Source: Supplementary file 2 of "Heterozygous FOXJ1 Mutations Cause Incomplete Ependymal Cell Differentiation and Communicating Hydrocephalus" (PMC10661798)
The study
The authors study the transcription factor FOXJ1, which governs development of multiciliated cells, and hydrocephalus. They compare wild-type mice with heterozygous Foxj1 WT/CreERT2::GFP mice, in which a CreERT2::GFP insertion disrupts one Foxj1 allele, and examine the ependymal cells lining the brain ventricles and their motile cilia.

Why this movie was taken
It belongs to an ex vivo flow test. Freshly harvested brains were cut coronally into 1 mm slices through the lateral ventricle, glued to a dish and submerged in PBS (pH 7.4). About 0.3 µl of fluorescent microspheres (prediluted 1:5000) was dispersed into the ventricle lumen and filmed by video microscopy. Bright specks are microspheres, used as flow tracers; no cell or cilia marker is described for this assay. Single greyscale panel with black borders. One movie per genotype appears to have been supplied; from file order this is probably the heterozygous slice, but no label confirms it. Frame interval, duration and scale are not given, and no structures are labelled.

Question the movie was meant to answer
How do microspheres move within the lateral ventricle of this slice, and in what direction or directions?

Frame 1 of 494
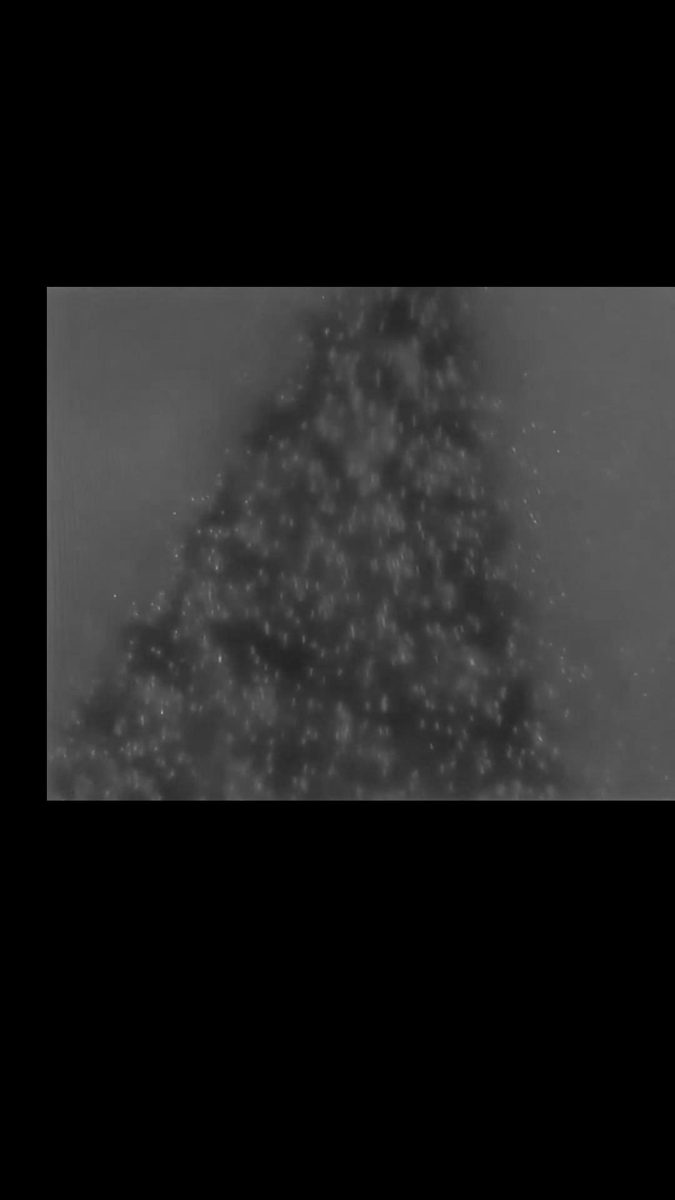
The brain slice opens the lateral ventricle, a fluid-filled cavity lined by ependymal cells. In the living brain, each mature multiciliated ependymal cell carries a tuft of motile cilia. FOXJ1 switches on the genes for building and powering those cilia, and planar polarity aligns their strokes so that neighbouring cells move cerebrospinal fluid along the wall together. This experiment asks whether that lining still drives ordered flow ex vivo, probably in tissue with one disrupted Foxj1 allele. The cilia are not visible, so the microspheres must report their work indirectly.

The wedge-shaped darker space is probably the lumen, tapering between two paler walls of brain tissue. Microspheres already fill it at many depths, some sharp and others blurred. Many within the lumen appear as short streaks roughly along the cavity's long axis, whereas those over the flanking tissue are mostly compact points. This contrast suggests that the luminal fluid is already moving while the beads over tissue are slower or stuck, although one frame cannot give the direction of travel. Nor can it identify the driver: ciliary beating, residual motion from adding the beads, convection and drift in the open bath all remain possible. Faster, consistently directed transport beside the walls would favour cilia.

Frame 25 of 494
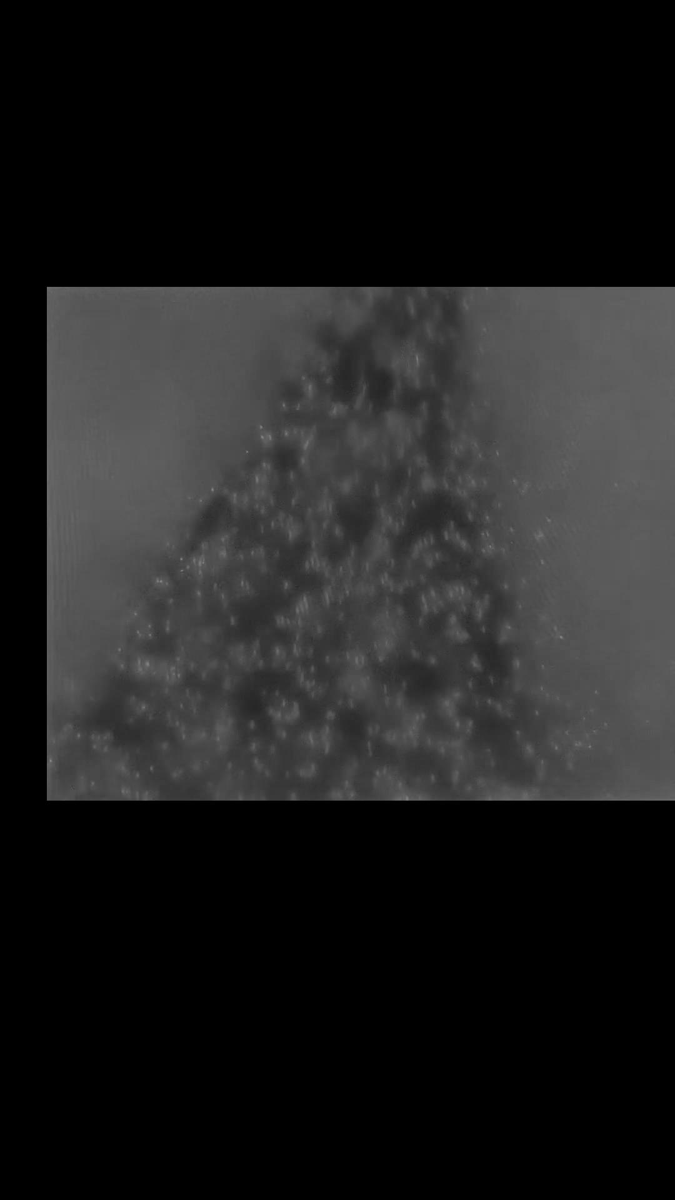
The ventricular fluid takes one small step toward the narrow end of the cavity midway through the interval, and a few frames later the whole bead pattern is replaced at once. These are two different events. In the first, bead clusters and the gaps between them can be matched: those near the narrow end move nearly twice as far as those deep in the wide part, and beads on both sides tilt inward, so the fluid is converging as it goes. In the second, no bead or gap can be matched, and the beads over the flanking tissue are exchanged together with those in the lumen. No current should swap slow and fast beads alike in an instant, so this is most likely a cut in the recording and says nothing about flow speed.

Between the two, the beads hold still. The clip probably repeats sparsely sampled images, so the pauses are not pulses of ciliary beating. The streaks run along the long axis and lean with the nearer wall, as this converging motion predicts. One step cannot exclude a slosh, and ependymal cilia, a bath current or residual motion from adding the beads could each produce it.

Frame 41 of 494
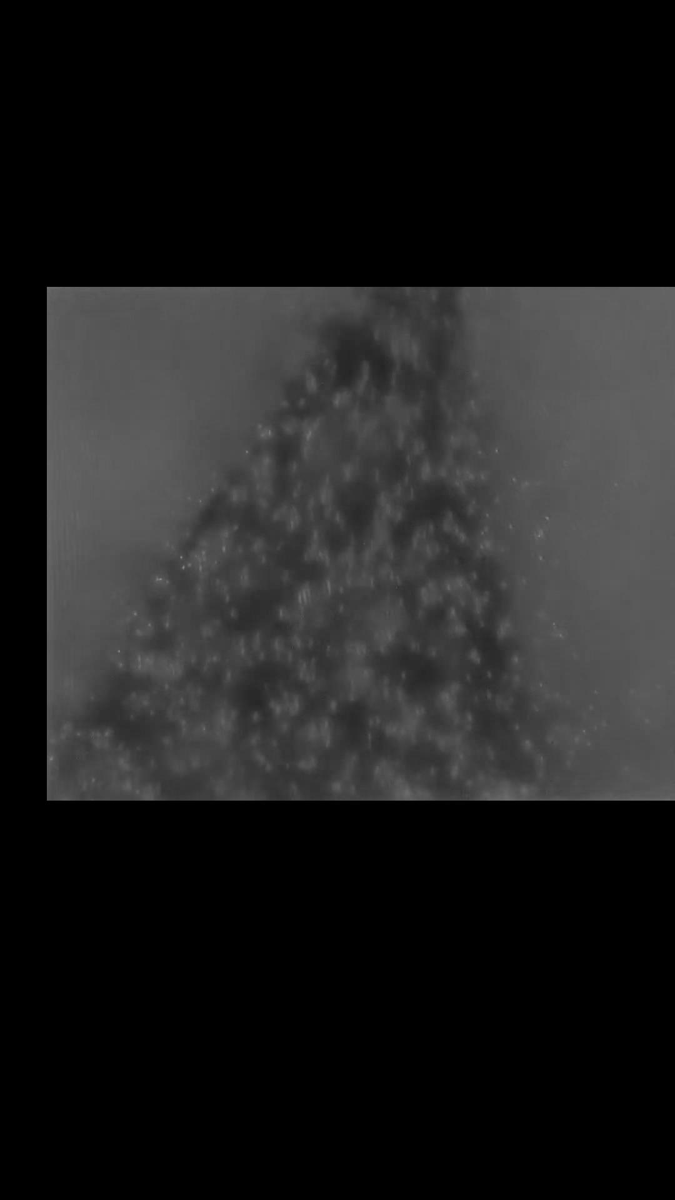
The ventricular fluid again moves toward the narrow end of the cavity, in a single step midway through the interval, which firms up the direction seen in the first small step. Bead clusters, streaks and bead-free gaps throughout the lumen shift together, about twice as far near the narrow end as deep in the wide part. Many faint beads also lose sharpness at that step, probably partly from video compression, so their disappearance cannot be read as transport.

Mid-channel beads lead and those near both walls lag, at roughly half the central distance or less. The few sharp beads resting on the sloping-side tissue do not move at all, so they are probably stuck to the cut surface, and they rule out slice drift. Beads over the opposite tissue, close to the lumen edge, creep slightly in the same direction, so they are probably suspended above the slice.

A stream that is fastest in the middle looks like fluid dragged by its walls. Ciliary pumping could still contribute from elsewhere, but no fast layer lies along the ependyma here.

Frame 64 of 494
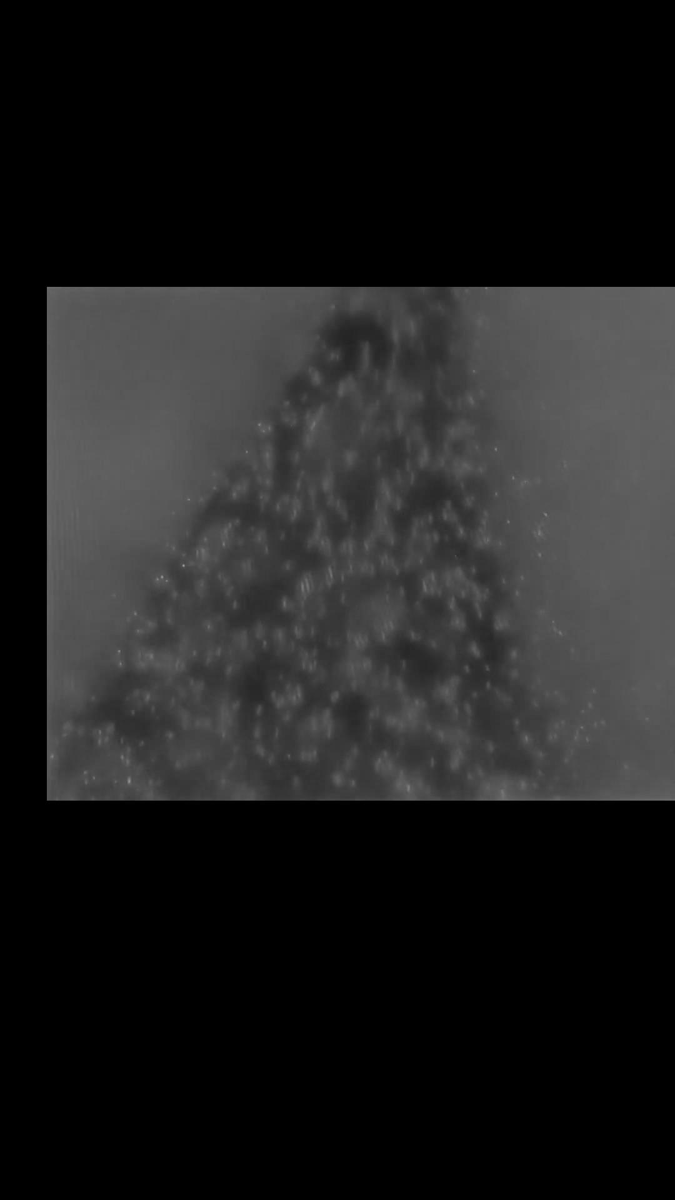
The ventricular fluid is moving toward the narrow end of the cavity, and this further coherent shift makes the direction secure. In one step late in the interval, recognisable bead streaks, clusters and bead-free gaps across the lumen all move that way. Sharp beads on the sloping-side tissue do not shift, so the slice itself is not drifting, and those at the opposite edge only creep.

The transport is uneven. A mid-lumen streak near the narrow end travels about twice as far as features in the wide part, and a cluster beside the sloping wall moves only slightly, angled along the wall. Speeding up where the channel narrows is what continuity predicts, and slow beads near both walls suggest drag there. That offers no support for a fast cilia-driven layer, although bead depth differs and cilia elsewhere could still drive the current.

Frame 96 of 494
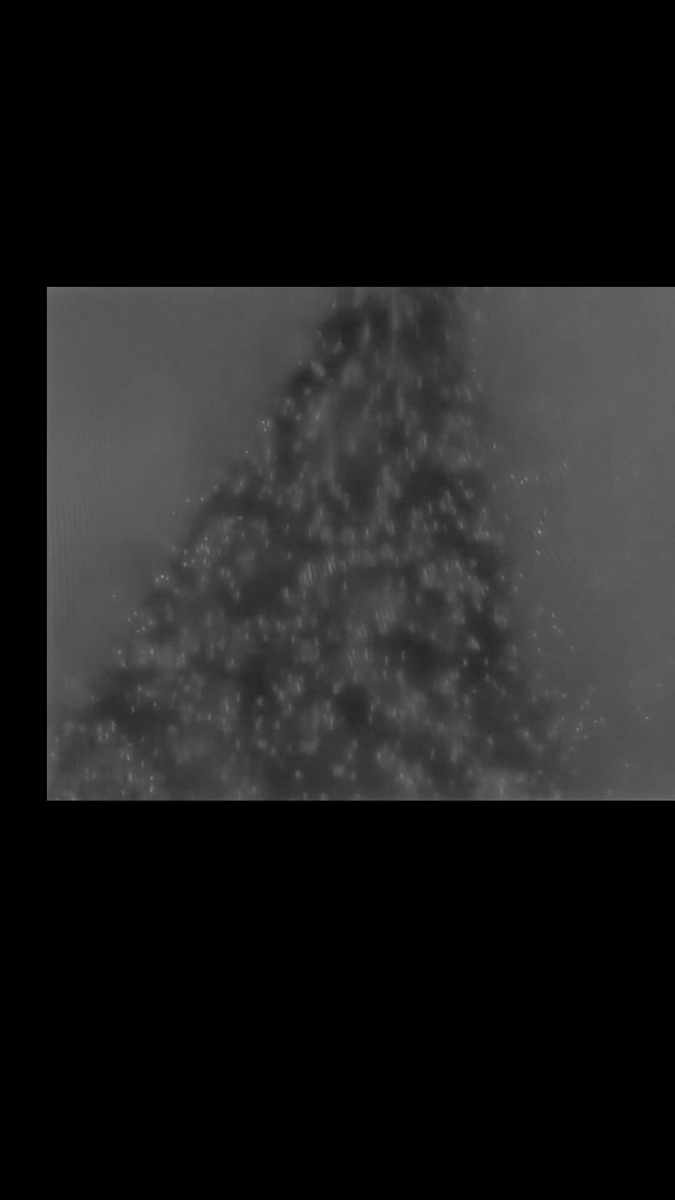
The luminal fluid is still streaming toward the narrow end and converging as it goes. Another step in the same direction makes random bead jostling or a back-and-forth slosh an unlikely explanation, though with no time scale a slowly decaying current from adding the beads remains possible.

A mid-lumen streak near the narrow end again travels furthest, while the arc of streaks lower in the cavity advances little more than half as far. A streak near the sloping wall moves obliquely along it, toward the middle, so the fluid follows the ependymal boundary. Sharp beads on the sloping-side tissue stay fixed, and those at the opposite edge creep slightly with the stream. Many faint beads sharpen just before the step without moving, probably an effect of video compression, so they are not new arrivals.

The same slow-wall, fast-centre pattern fits fluid being drawn through a tapering channel. Cilia beyond the narrow end could be pulling it, but that is a guess; bath currents could too.

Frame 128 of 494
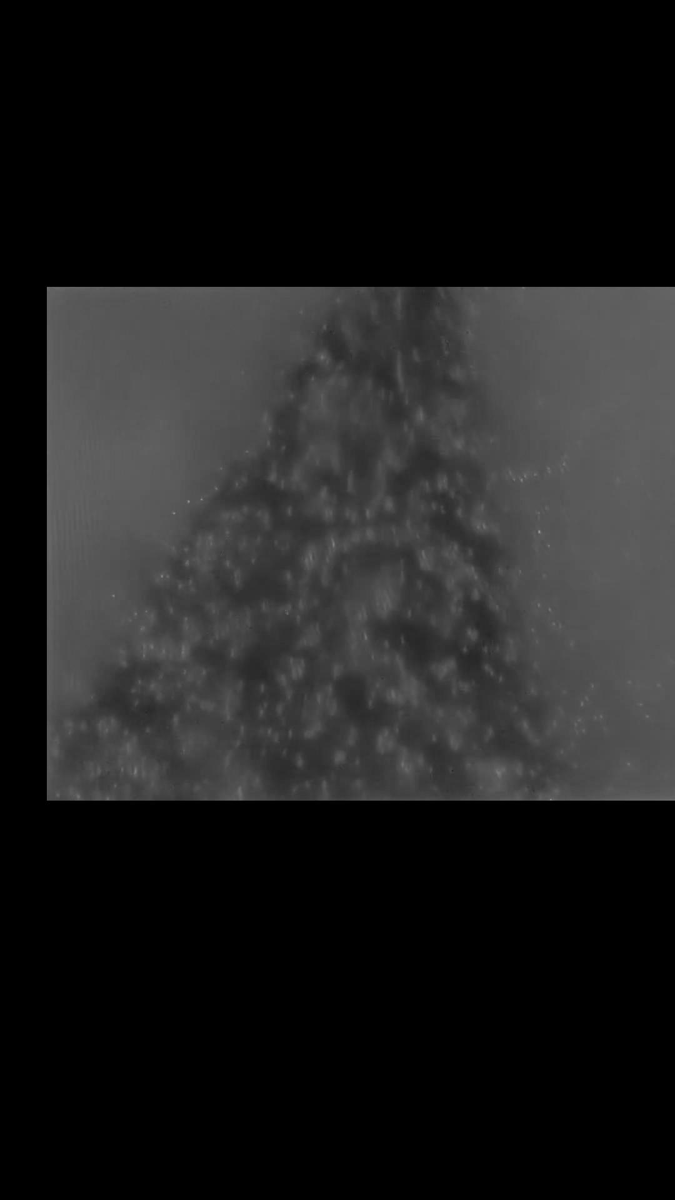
The luminal fluid keeps streaming toward the narrow end, fastest along mid-channel. Two more steps carry the beads the same way, one early and one at the very end, with no reversal and no clear loss of pace. Slosh therefore looks still less likely, though a slowly fading current from adding the beads remains possible.

The transverse row of beads in mid-lumen acts like a line of dye. Its centre advances about twice as far as its ends, so the row bows more strongly toward the narrow end. The bead-free pocket in the wider part behind it moves less. Beads on the sloping-side tissue stay put, and those at the opposite edge creep by about a fifth of the central distance. Fluid drawn or pushed through a tapering channel, with drag at its walls, would do this. Cilia driving a fast layer along these walls should instead carry the ends ahead, but the beads' unequal depths weaken that test. Ciliary pumping elsewhere in the ventricle is still possible.

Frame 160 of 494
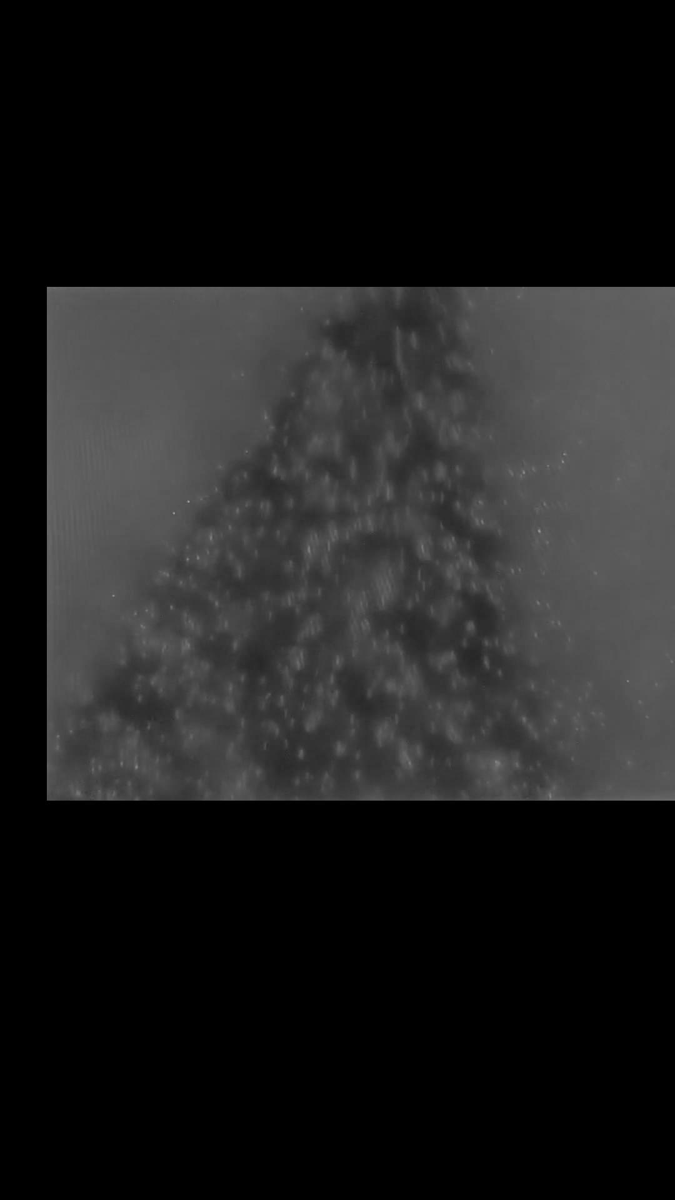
The luminal fluid continues toward the narrow end, and shear across the channel is now pulling the mid-lumen row of beads apart. In a single step late in the interval, the middle of the row advances about twice as far as its two ends. The bow steepens, and the row looks fainter and looser toward the wall opposite the sloping one. Probably faster mid-channel fluid is stretching the group, although beads moving out of focus would also fade it.

The thin streak near the narrow end again travels far, while beads in the wider part edge forward and sharp wall beads stay put. Only one step occurs here because new images come sparsely, so it does not mean the flow has slowed.

The lining still shows no faster layer beside it. Ependymal cilia may contribute gently, but bulk current through a tapering, dragging channel remains sufficient, and the flow's source remains unidentified.

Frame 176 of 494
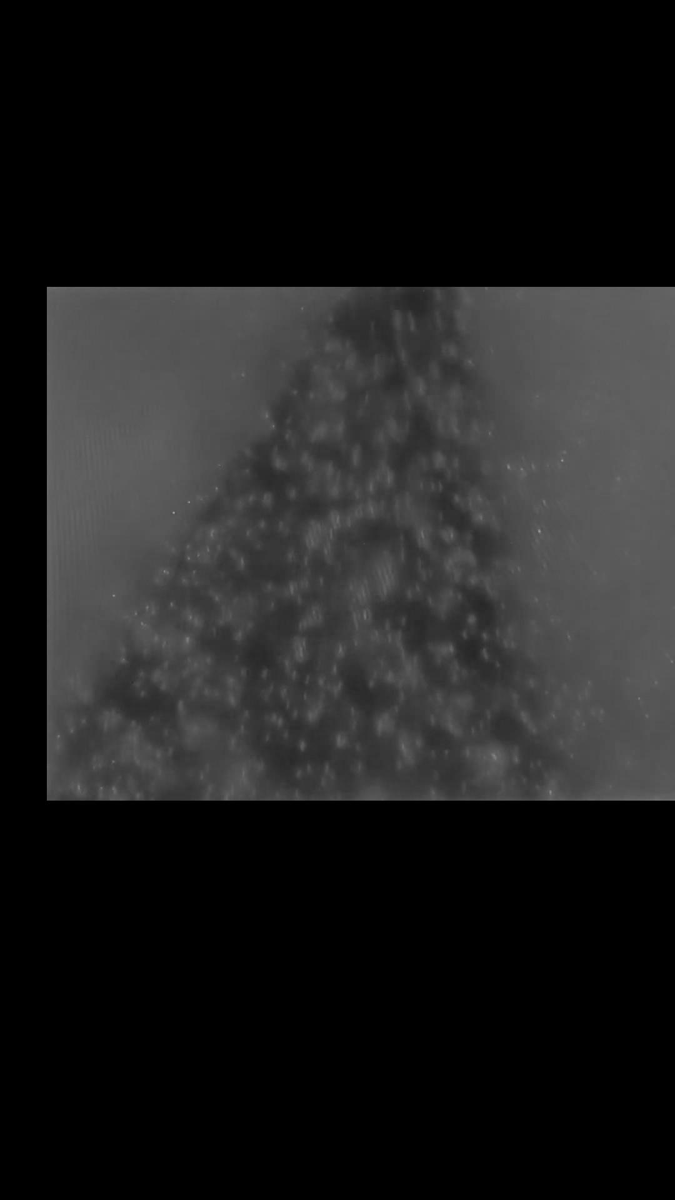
The ventricular fluid takes another step toward the narrow end, at the very close of the interval, with no sign of reversing. The mid-lumen row of beads goes on being sheared: its centre advances roughly twice as far as beads toward the sloping wall and nearly twice as far as those toward the opposite wall. The group in the wider part behind it moves a little less than the row's centre, and beads near the narrow end move furthest, so the stream still speeds up along the taper.

Sharp beads on the sloping-side tissue stay fixed, while those just outside the opposite edge creep along. Speed therefore falls off gradually from mid-channel to both margins, as viscous drag at the walls would produce, although beads at different depths blur the profile. Ependymal cilia could feed such a stream from elsewhere, but nothing here shows a wall-driven layer, and one sparse step cannot reveal a lasting change in speed.

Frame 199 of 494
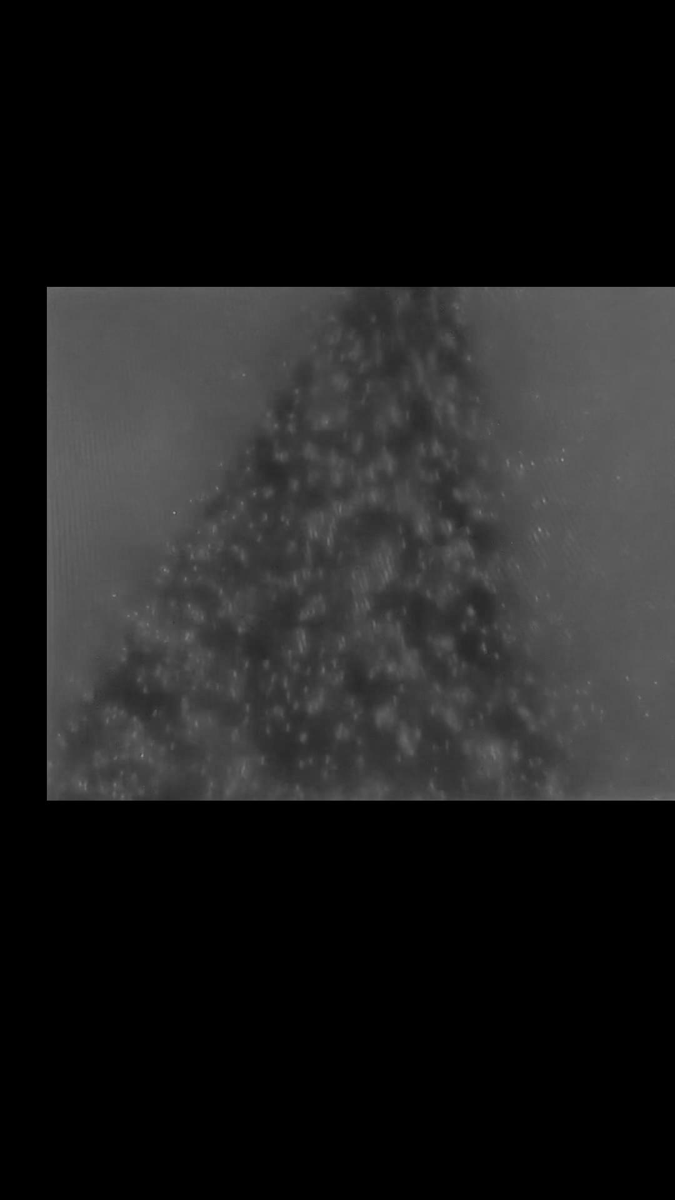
The luminal fluid takes another step toward the narrow end, at the very close of the interval, again fastest in mid-channel. The core advances about twice as far as beads near the sloping wall and well ahead of those near the opposite wall, and beads near the narrow end cover about twice the distance of those deep in the wide part. This is the same sheared, tapering stream as before.

Sharp beads on the sloping-side tissue hold their positions, so the slice is not shifting. Beads just outside the opposite edge creep slightly with the stream, and a few specks there appear or vanish, so these are probably suspended above the cut surface and not stuck. The individual streaks followed at the narrow end can no longer be recognised; they may have been carried out of view, but the image refreshes at the same step.

A faster core still favours bulk flow over a wall-led stream. Ependymal cilia could contribute, but their beating is not resolved here.

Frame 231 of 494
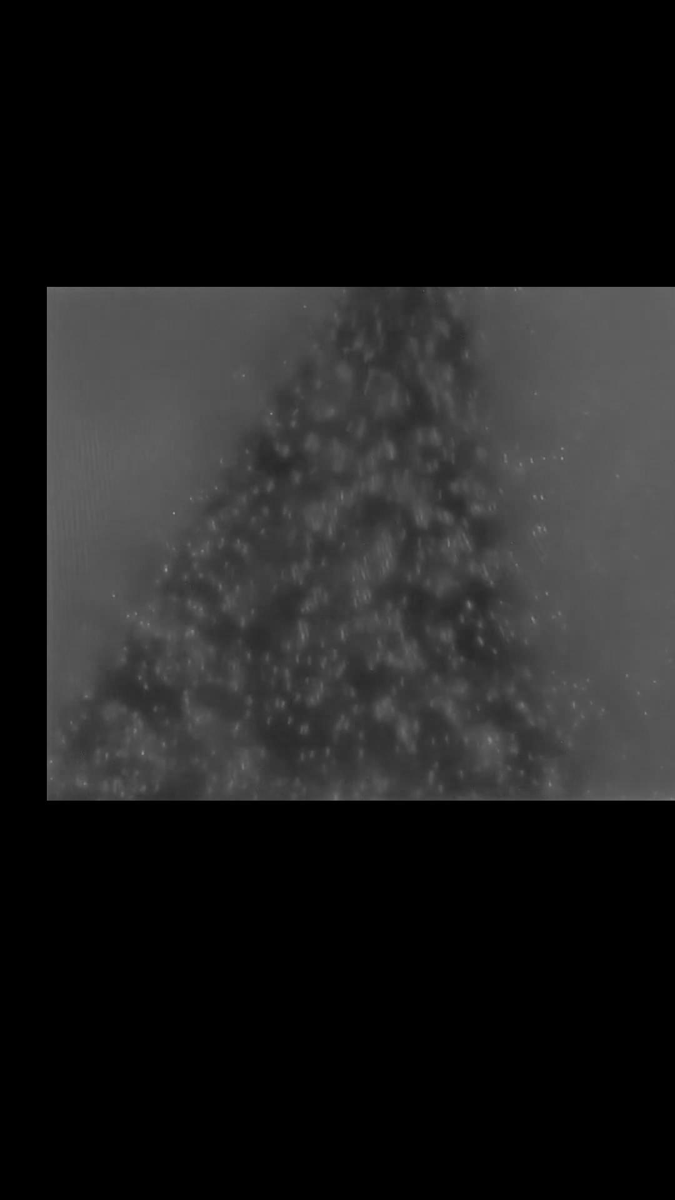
The ventricular fluid makes one more step toward the narrow end, still converging from both sides. The dark, bead-poor pocket behind the mid-lumen row and the bead group following it advance well ahead of their flanks, and blurred beads nearer the narrow end advance further still. A cluster on the sloping-wall side moves less and slips toward midline. Bright beads near the opposite wall move roughly half as far as the core, with a slight inward tilt, and streaks nearby lean parallel to that wall. This is what fluid must do as its channel tapers, with walls steering and slowing it.

Sharp beads over the tissue beside the sloping wall stay put, so the slice has not drifted. The row's own streaks are now hard to follow, but new specks and lost sharpness coincide with an image refresh and need not mean beads arrived or left.

Ciliary beating is not resolved. Slower transport near both margins still gives no sign of an ependyma-led fast layer, although distant cilia or bath currents could drive this one-way stream.

